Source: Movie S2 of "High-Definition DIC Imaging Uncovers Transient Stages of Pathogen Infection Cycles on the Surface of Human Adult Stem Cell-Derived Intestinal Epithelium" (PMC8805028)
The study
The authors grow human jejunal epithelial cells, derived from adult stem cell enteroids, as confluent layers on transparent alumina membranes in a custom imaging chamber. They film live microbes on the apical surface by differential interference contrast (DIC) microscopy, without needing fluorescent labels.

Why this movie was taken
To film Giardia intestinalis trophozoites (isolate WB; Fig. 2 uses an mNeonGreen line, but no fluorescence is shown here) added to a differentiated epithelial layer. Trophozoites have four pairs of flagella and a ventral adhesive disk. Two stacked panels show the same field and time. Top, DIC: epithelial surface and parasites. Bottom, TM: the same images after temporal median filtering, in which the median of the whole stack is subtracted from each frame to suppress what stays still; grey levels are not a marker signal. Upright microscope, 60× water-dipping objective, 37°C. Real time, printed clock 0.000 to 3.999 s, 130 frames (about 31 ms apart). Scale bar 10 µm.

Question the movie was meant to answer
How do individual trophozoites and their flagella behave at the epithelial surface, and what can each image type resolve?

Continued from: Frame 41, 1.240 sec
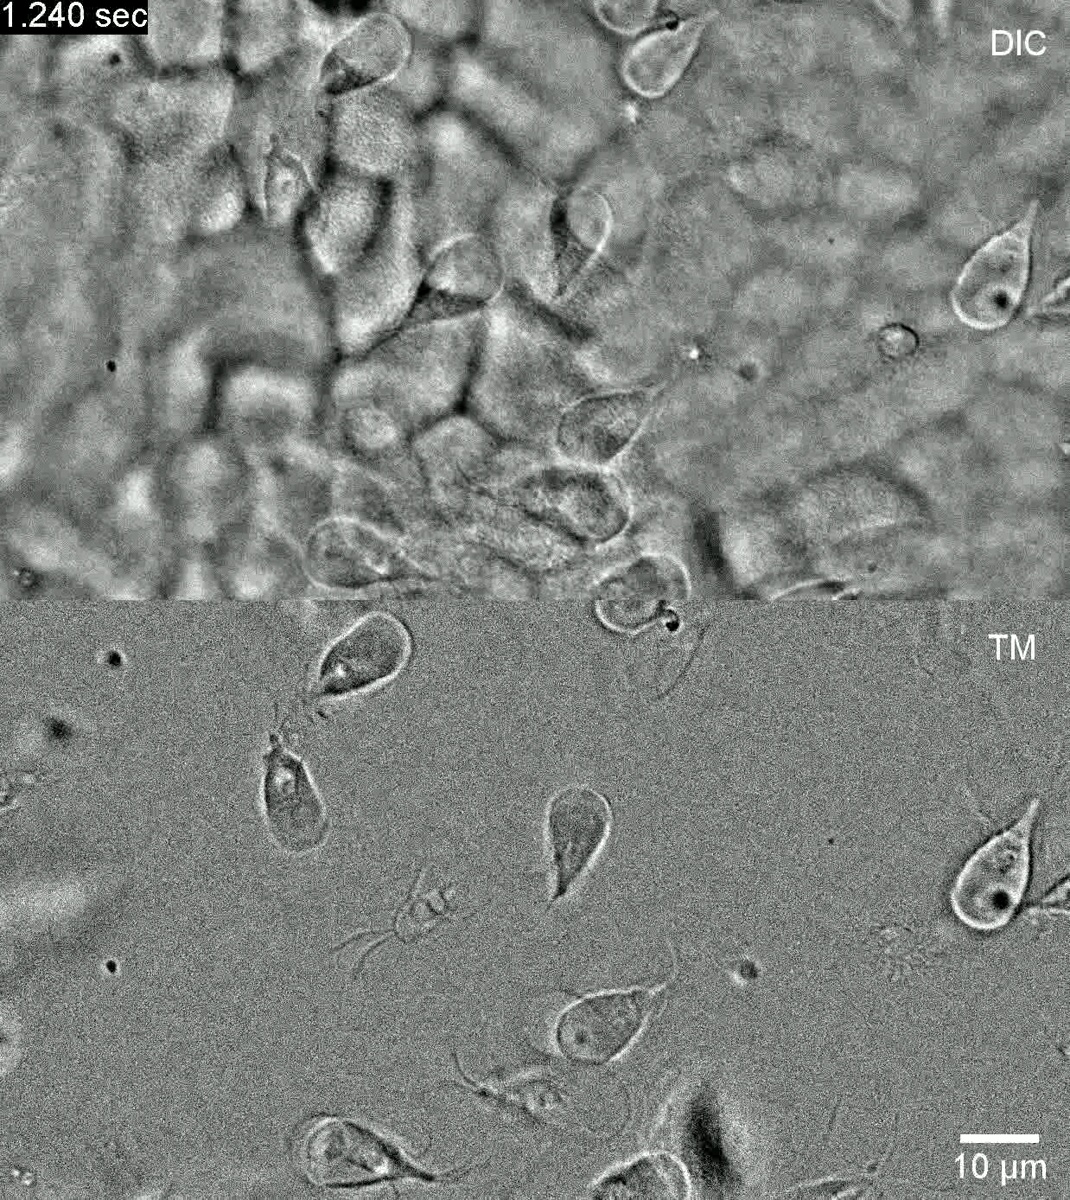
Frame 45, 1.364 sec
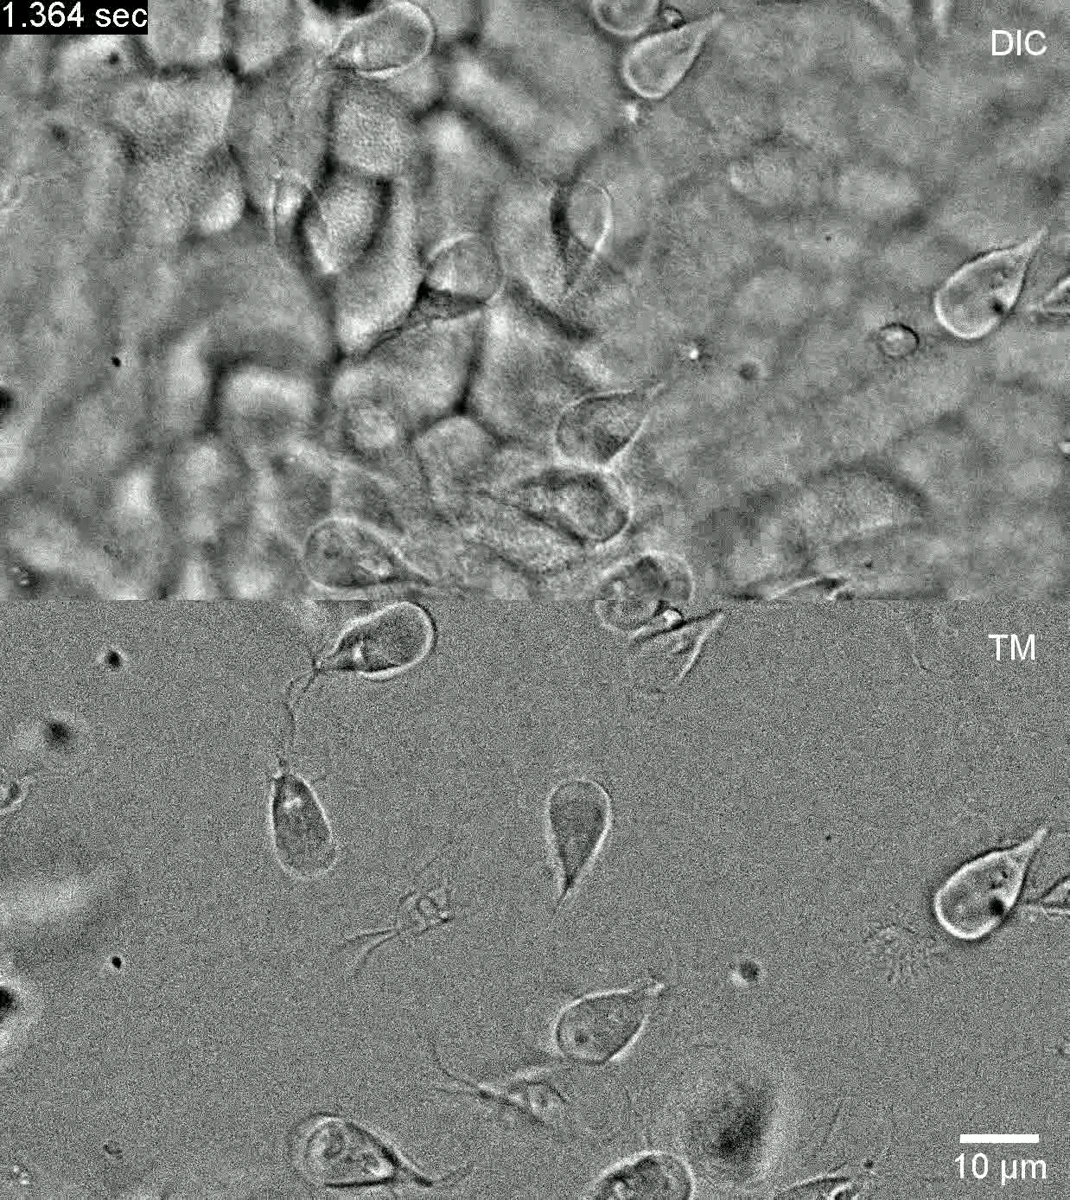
The tail-to-tail trophozoites keep swimming apart, so their separation is sustained. Each advances broad end first by about 3 µm, near 25 µm/s, and the upper one turns another 10–20°. Their flagella now span a tail gap that has roughly doubled to about 14 µm; strands from the two cells may overlap or be entangled, but neither cell visibly slows, so any link is not a strong tether.

The upper-edge parasite's tail swings out by about 2 µm while its broad end holds, and its outline reappears after subtraction. Anterior disk grip with a free tail would explain this pivot. The trophozoite that arrived beside it has now stopped, moving well under 1 µm, so it goes from swimming to holding within about 0.4 s of entering view; disk attachment is the likely cause, though contact is not resolved. The swimmer over the flatter epithelium slows to about 15–20 µm/s and turns some 15°, while the dark particle barely moves, further favouring passage over or under it.

The attached cell's flagella keep rearranging without travel. The defocused body broadens again, another reversal consistent with rolling.

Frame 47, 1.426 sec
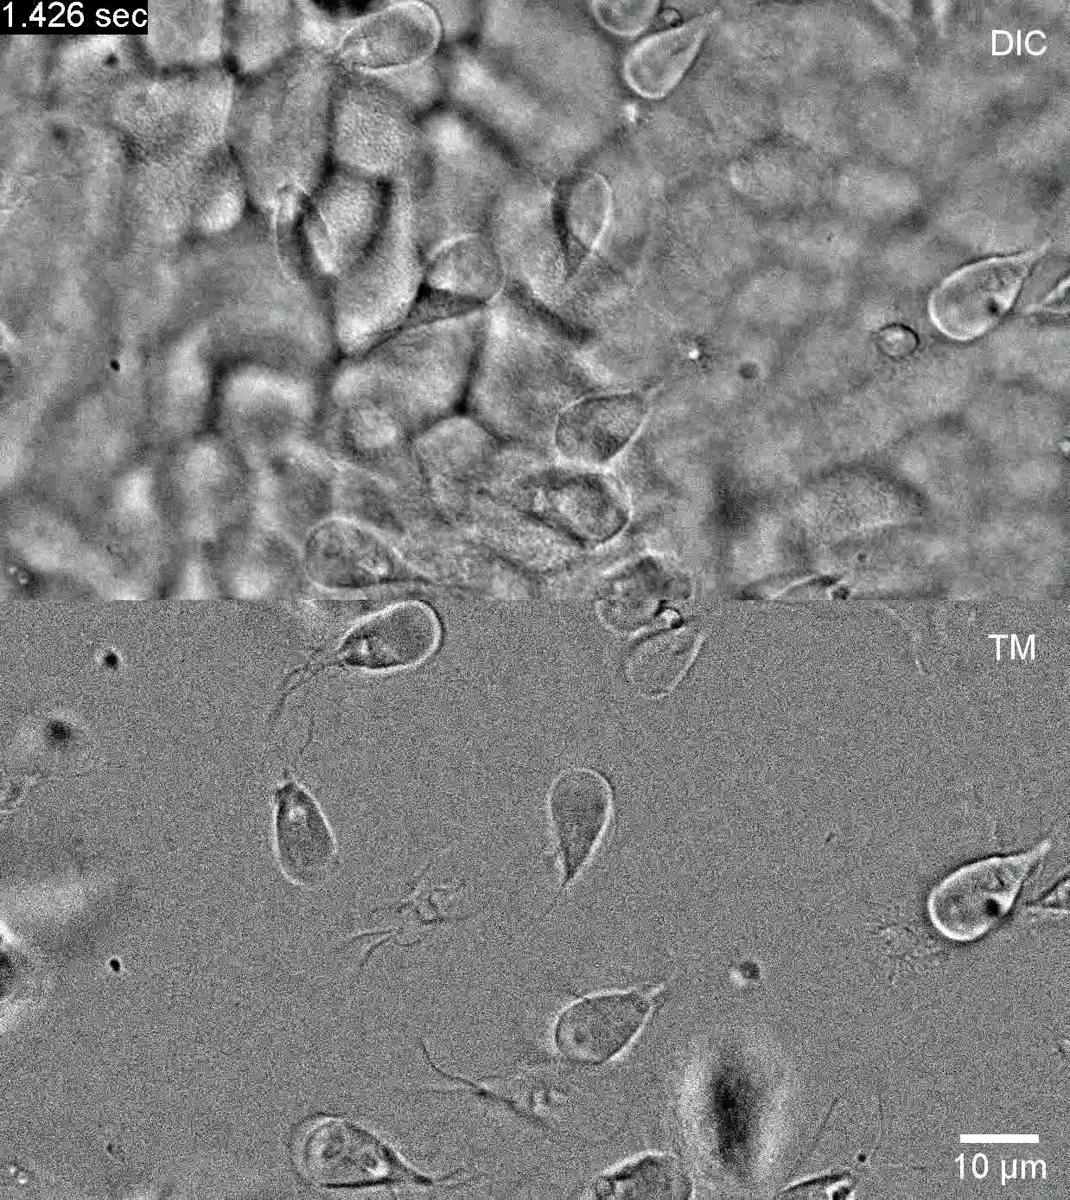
The two tail-to-tail trophozoites part completely. Their flagella, which had bridged the gap as one strand, now end separately: the upper cell's tail carries two splayed flagella and the lower cell's tail a single wavy one. The strands had therefore overlapped or been loosely entangled and slipped free. Neither cell surges on release; each gains only about 1 µm broad end first, near 15–20 µm/s, so the contact was carrying little load.

Drive still varies from cell to cell. The central swimmer, which had almost stopped at the mosaic's margin beyond the attached cell, sets off again by about 1.5 µm broad end first, near 20 µm/s. The swimmer over the flatter epithelium makes about 15 µm/s while its tail swings sideways. The upper-edge parasite brings its tail back by about 2 µm with little travel, a reversal that supports pivoting on a held broad end.

The attached cell's mid-body flagella form an open arc and then fold closer, while its body stays put. The defocused body narrows and darkens again within one frame, as rolling would predict.

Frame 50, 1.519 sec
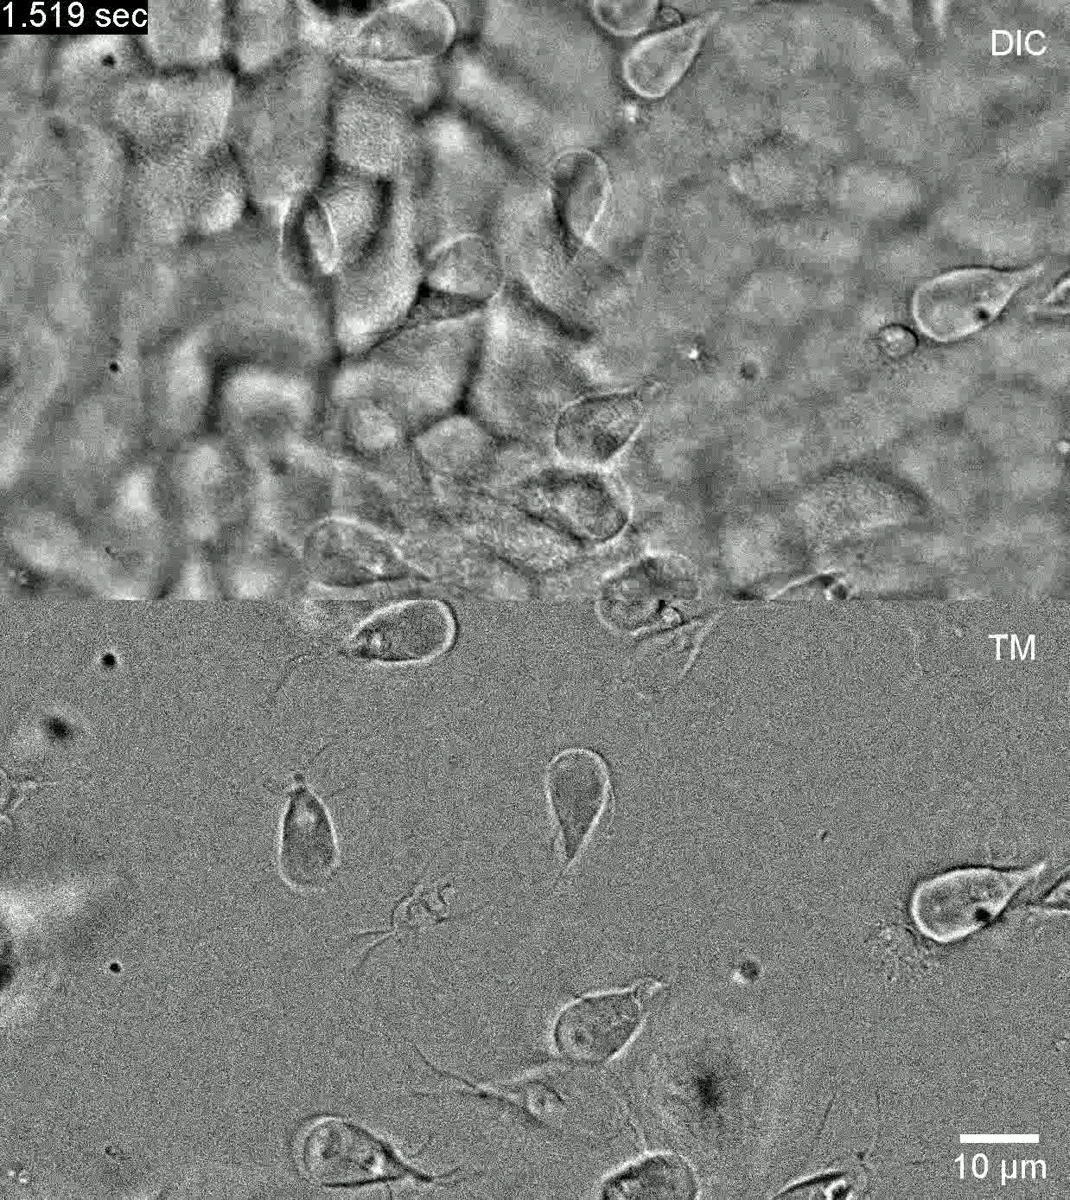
The parted trophozoites now act independently, as expected once nothing links them. The upper one swims on broad end first, about 2 µm at roughly 20 µm/s. The lower one almost stops, its broad end shifting under 1 µm while its tail swings about 10°, and flagella now splay to either side of the tail. Flagellar drive turned sideways, or renewed surface drag, could produce this switch from travel to turning.

The trophozoite at the mosaic's margin holds its pace, near 25 µm/s. The swimmer over the flatter epithelium recovers to a similar speed and turns about 10–15°; the dark particle now lies nearer its tail, as continued passage past it would predict.

The upper-edge parasite fades after subtraction while its body persists in DIC, so its tail has returned to its usual pose, supporting a held broad end. The attached cell's flagella still rearrange without travel. The defocused body broadens and fades over about 0.1 s while drifting 3 µm, consistent with rolling while swimming, though a focus change could contribute.

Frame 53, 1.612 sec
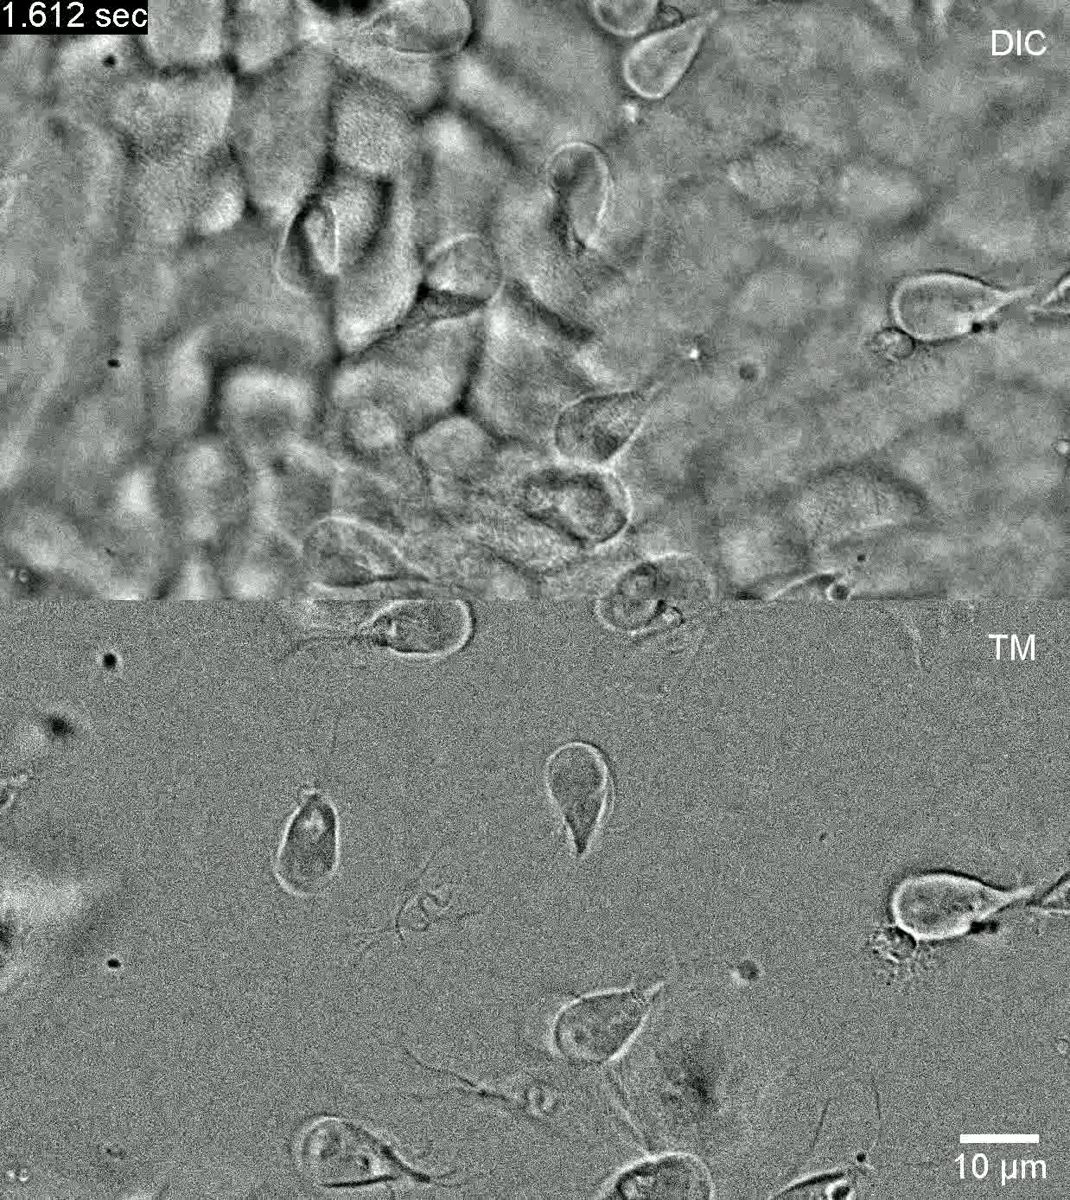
The trophozoites keep steering while their pace changes little, so turning and propulsion vary separately. The swimmer over the flatter epithelium holds about 25–30 µm/s while its axis turns some 15° and its tail sweeps about 4 µm sideways, as tail flexion or uneven flagellar drive could produce. The dark particle moves little and now emerges at its flank, which makes collection or steady pushing unlikely.

Of the two parted cells, the upper one swims on broad end first near 20 µm/s and turns about 10°, its flagella streaming behind. The lower one pivots another 10–15° and creeps only about 1 µm; its splayed flagella give way to one long strand trailing from the tail, so the change in beating has not yet restored travel. The trophozoite at the mosaic's margin slows to about 10 µm/s as its tail swings.

The attached cell extends thin flagella out from both flanks without shifting its body, so its grip persists. The defocused body drifts but does not clearly narrow, leaving the rolling interpretation untested here.

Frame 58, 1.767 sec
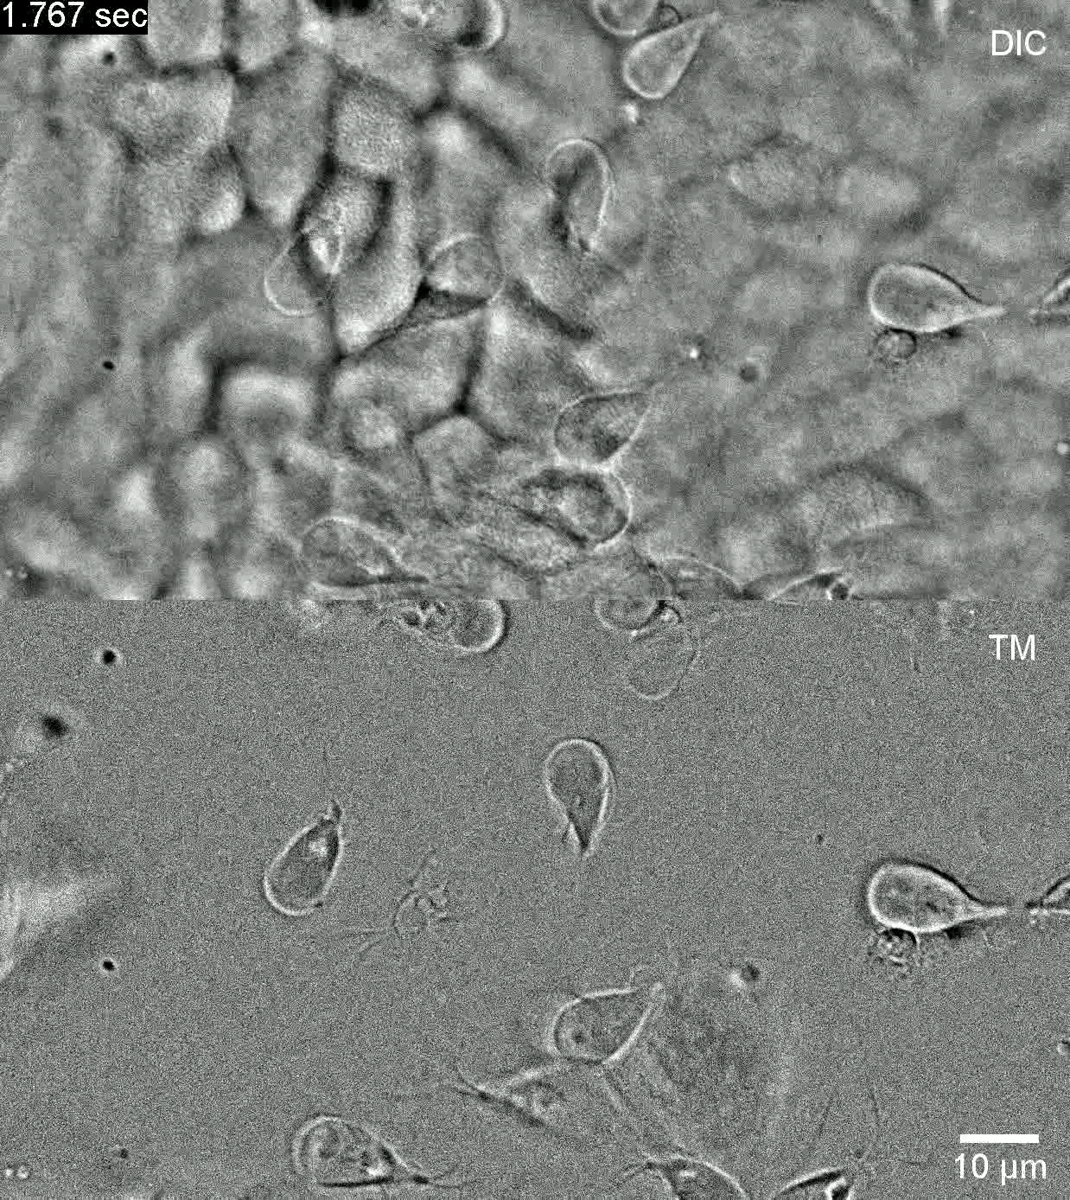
The lower of the two parted trophozoites regains thrust, so its pause was temporary, as in the other swimmers. It advances broad end first by 2–3 µm, near 15–18 µm/s, and turns about 20° as its tail swings the other way. Its former partner also quickens, to roughly 27 µm/s, and lies partly outside the field. The trophozoite at the mosaic's margin does the opposite: it gains under 1 µm while its tail keeps flexing, probably through weaker drive or more surface drag.

The swimmer over the flatter epithelium covers about 3 µm and turns some 15°. The granular cluster beside its broad end stays in place, so the cell slides past material that may be stuck to the epithelium, while the dark particle at its flank is drawn about 3 µm along with it before lagging, as fluid coupling or brief adhesion could do.

The attached cell's flagella rearrange again without moving its body. The defocused body spreads from a compact, already fading core to a broad, faint shape with no narrow phase between, so drift out of focus explains this step better than rolling.

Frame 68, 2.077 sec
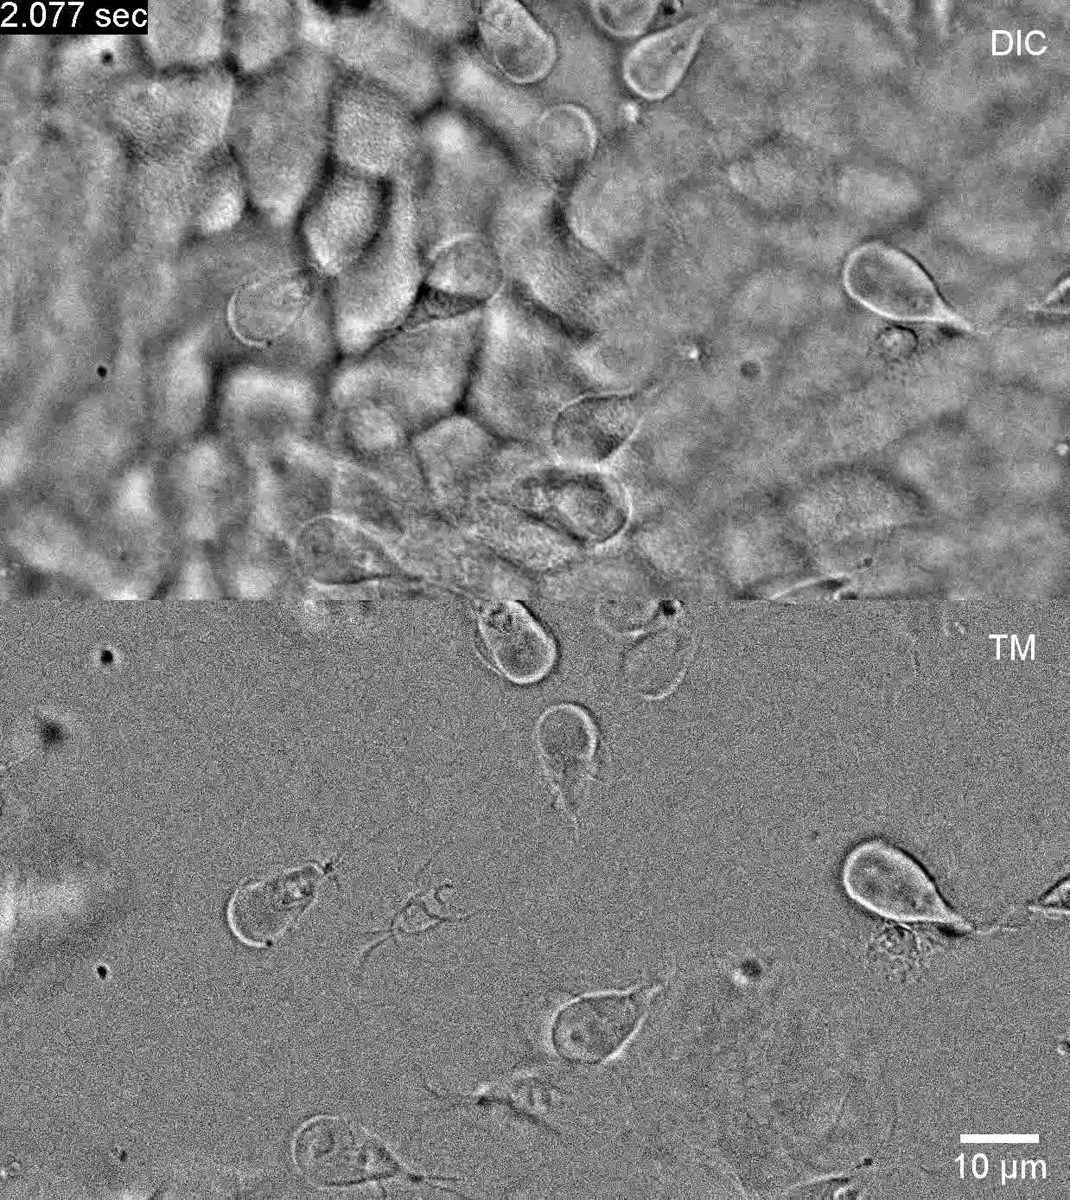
The trophozoites switch between holding and swimming again, and one switch can now be timed. The trophozoite at the mosaic's margin hardly moves for another 0.12 s, then leaves broad end first at roughly 25 µm/s, covering 4–5 µm. A flagellum bows out from its flank around departure, so a change in beating probably drives the start, although release of a weak disk grip would look the same.

The upper of the two parted cells does not leave: it curves through some 45° back over the mosaic, speeds up to about 35 µm/s and closes on the departing cell. Its former partner swims steadily off the mosaic, covering about 5 µm while turning about 25°; the epithelial cell its tail had overlain shows no visible disruption. The swimmer over the flatter epithelium drops from about 25 to under 10 µm/s while turning some 20°; the granular cluster again stays behind.

The lowest parasite, which has crept 5–6 µm broad end first since the start, almost stops, as a slowly tightening grip would predict. The attached cell's flagella have meanwhile repeated their shapes about seven times a second for two seconds without travel. The defocused body fades steadily, favouring drift out of focus.

